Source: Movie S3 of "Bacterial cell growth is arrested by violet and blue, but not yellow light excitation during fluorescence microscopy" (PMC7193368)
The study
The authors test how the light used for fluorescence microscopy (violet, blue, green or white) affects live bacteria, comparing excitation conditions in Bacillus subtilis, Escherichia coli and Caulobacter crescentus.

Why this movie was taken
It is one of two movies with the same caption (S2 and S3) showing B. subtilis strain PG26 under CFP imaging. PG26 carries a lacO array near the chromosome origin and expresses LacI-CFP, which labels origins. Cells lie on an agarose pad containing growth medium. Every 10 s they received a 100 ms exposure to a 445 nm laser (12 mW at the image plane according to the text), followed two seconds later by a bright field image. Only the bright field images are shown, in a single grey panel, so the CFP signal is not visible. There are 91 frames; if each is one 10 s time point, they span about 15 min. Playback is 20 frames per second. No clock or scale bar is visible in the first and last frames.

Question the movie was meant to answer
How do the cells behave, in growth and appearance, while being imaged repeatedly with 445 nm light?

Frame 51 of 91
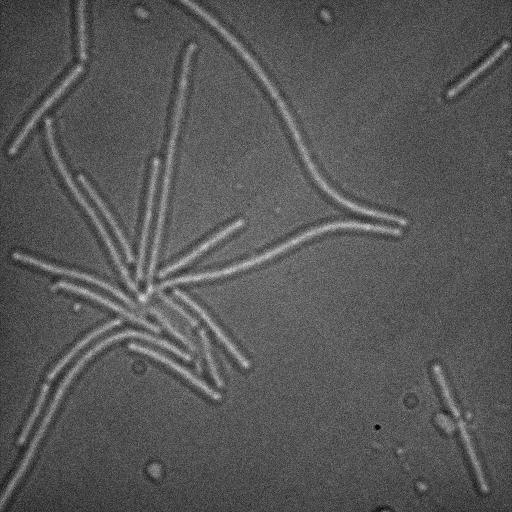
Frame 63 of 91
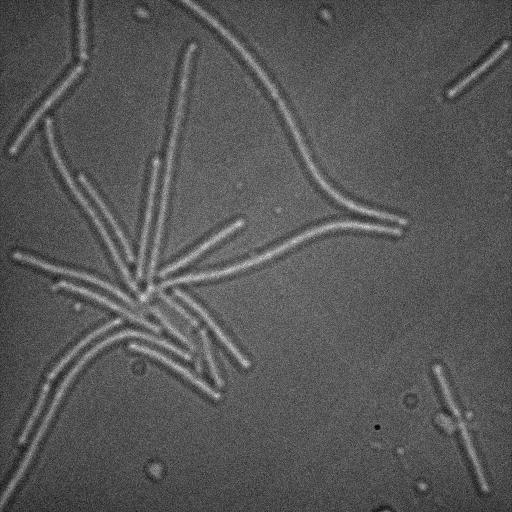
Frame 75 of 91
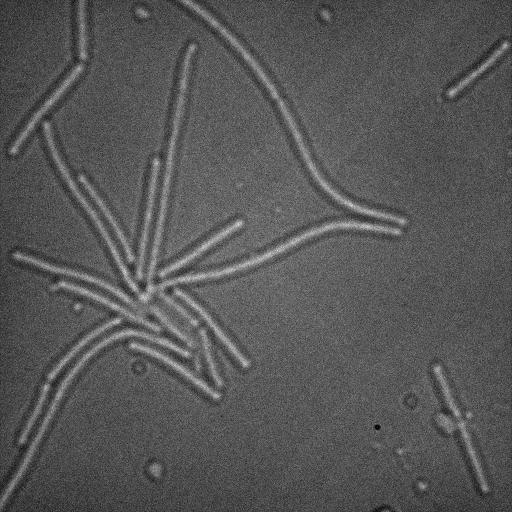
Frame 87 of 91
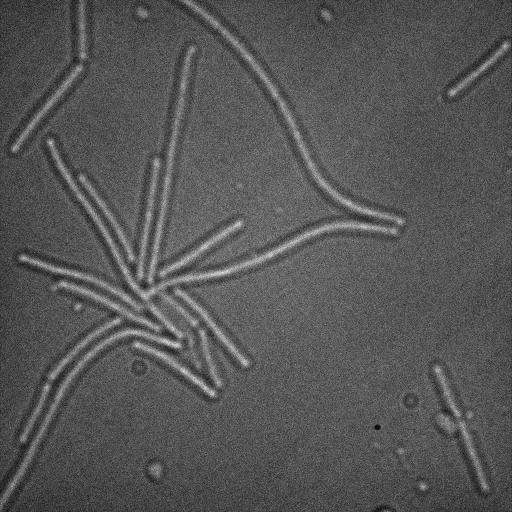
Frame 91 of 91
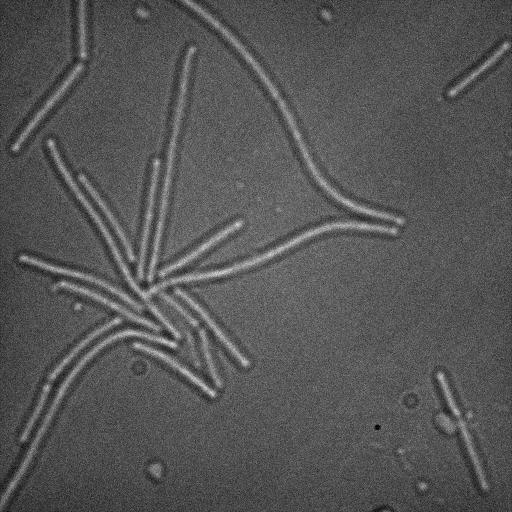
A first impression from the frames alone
Delayed, asynchronous contraction of cells that had already stopped growing, without lysis. Seen: rods keep almost constant length for about 12 minutes. Different cells then draw in their poles at different moments within the last 3 minutes, and stay bright, smooth and unburst. Known: turgor stretches the B. subtilis wall elastically, so losing pressure lets it recoil. Inference: accumulated damage reaches a threshold at which the membrane can no longer hold ions and water. The long silent period and the short window of onsets suggest depletion of a protective reserve or ion gradient rather than a constant per-pulse chance of failure. The background does not mention shrinkage, and arrest alone does not predict it.

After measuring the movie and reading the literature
Blue-lit bacteria stall, then some shrink suddenly
Under repeated blue light, bacteria in this movie kept nearly constant length for about twelve minutes and then 8 of 13 tracked cell ends drew in, five of them on cells that also became optically denser, without visible bursting; the authors already report the late shrinkage, though not its cell-by-cell timing.

What cannot be tested comes first: these bright-field files contain no measure of voltage, dye entry or turgor, and no unlit field of the same age. Cause and mechanism are therefore inference.

The shortening itself is real. Of 13 poles tracked in S3 with debris drift removed, 12 stay within about half a pixel to frame 50. Many then creep inward by up to 1.2 px, and 8 of the 13 retract by 2 px or more between frames 74 and 90, in seven separable events. The left fan rod draws in 6 px in two frames. The other five poles move only 1-2 px.

Some of these cells also become optically denser. Six of 23 segments show a contrast step, and five of those lie on cells whose poles retract at about the same time. Debris shows no step, so refocusing does not explain them, and nothing bursts. Three retracting poles have no such step, however, and rims darken slowly in nearly all cells from the start.

The other movies serve as controls. S1 shows the S3 field lengthening under bright field alone; S4 shows the S2 field growing under 514 nm; S5, also YFP, grows by eye. Under 445 nm the top rod in S2 retracts 7 px between frames 97 and 109. In S6 one isolated rod holds its length to frame 71 and then loses about 14%, while 44 of 47 segments densify. There the change is gradual and almost synchronous, which speaks against abrupt, independent collapse as a general rule. So does the joint retraction of the two touching chain tips in S3.

The best explanation is accumulated photodamage ending in loss of osmotic integrity, with elastic recoil of the wall. The late clustering of all seven events argues for a risk that rises with exposure. It cannot separate an exhausted reserve or ion gradient from many small membrane hits, so that part of the first reader's interpretation is untested. Release of poles stuck to the pad may account for much of the apparent asynchrony.

The paper already reports arrest within 5 min and shrinkage of some cells toward the end of S2 and S3, reads it as death, and describes a dose threshold. Figures 1-3 plot no B. subtilis lengths or onset times; Figures 4 and 5 concern other species and were not viewed. The nearest independent result is antibiotic-induced cytoplasmic condensation, delayed and then developing over about a minute, reported also in B. subtilis. Light killing without rapid lysis is known too. What is left is single-cell timing in a few cells: a modest refinement.

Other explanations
1. Drift, refocus or tilt. For: slow contrast change through S3; a refocus at frame 39-40 in S2. Against: debris moves under 1 px with no step; poles retract in different directions and at different frames; 5 cells step in contrast at different times. 5%. 
2. Pad ageing or drying. For: S3 follows S1 on the same pad, and no unlit field of the same age exists. Against: S1, S4 and S5 cells still grow at their ends; same order of arrest then shrinkage in S2 and S6; paper reports growth on pads for 130 min before violet light. 8%. 
3. Slow shrinkage with stick-slip release from the pad. For: creep from about frame 50, touching tips moving together, two-step jumps in an S2 kymograph, 3 of 8 retractions without density step, gradual change in S6. Against: 5 of 8 have density steps. 30% as the main source of the apparent asynchrony; compatible with turgor loss. 
4. Lysis. Against: contrast rises and outlines stay whole. 3%. 
5. LacI-CFP as sensitiser. S2, S3 and S6 all carry CFP by caption, so not tested here; the paper reports untagged spores affected by CFP light and shrinkage under 405 nm.

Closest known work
PMC7193368 (source, opened): same movies; reports arrest, late shrinkage of some cells and a dose threshold. Left as new: only single-cell timing and accompanying density steps. 
PMC8055701 (opened in part), nearest independent paper: antibiotic-induced cytoplasmic condensation in E. coli, also seen in B. subtilis, appears tens of minutes to hours after exposure and develops over about 1 min; modelled as solute leak through membrane nano-defects and turgor loss. Same: long delay, fast single-cell event, volume loss. Differs: drugs, not light; plasmolysis with phase-light regions, and in B. subtilis retraction from the wall, rather than whole-rod shortening. 
PMC8005082 (opened in part): 405/450 nm killing with limited dye entry and no rapid lysis; other species, no shrinkage timing. 
PMC3869158 (opened in part): E. coli that leak GFP but stay phase dark after osmotic downshock; other trigger. 
PMC11317493 (search opening only): depolarization and ROS in B. subtilis.

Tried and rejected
Global phase correlation for drift (biased by moving cells). First pole tracker crashed. Width: too noisy, no claim on radial shrinkage. First sigmoid fit failed on bounds. S2 sigmoids: 22 of 90 passed, but many are ramps of 60-88 frames or fit the refocus, so they are not used. In S3 only 6 of 23 segments passed. S6 threshold length failed after frame 104 and was replaced by edge tracking, consistent with displayed frames. Discarded as mistracked: S6 'right rod' edge, and some S1 debris (items disagree by up to 1.8 px in a check, so single-tip S1 growth values are uncertain by about 1 px; the two-ended LR pair cancels translation).

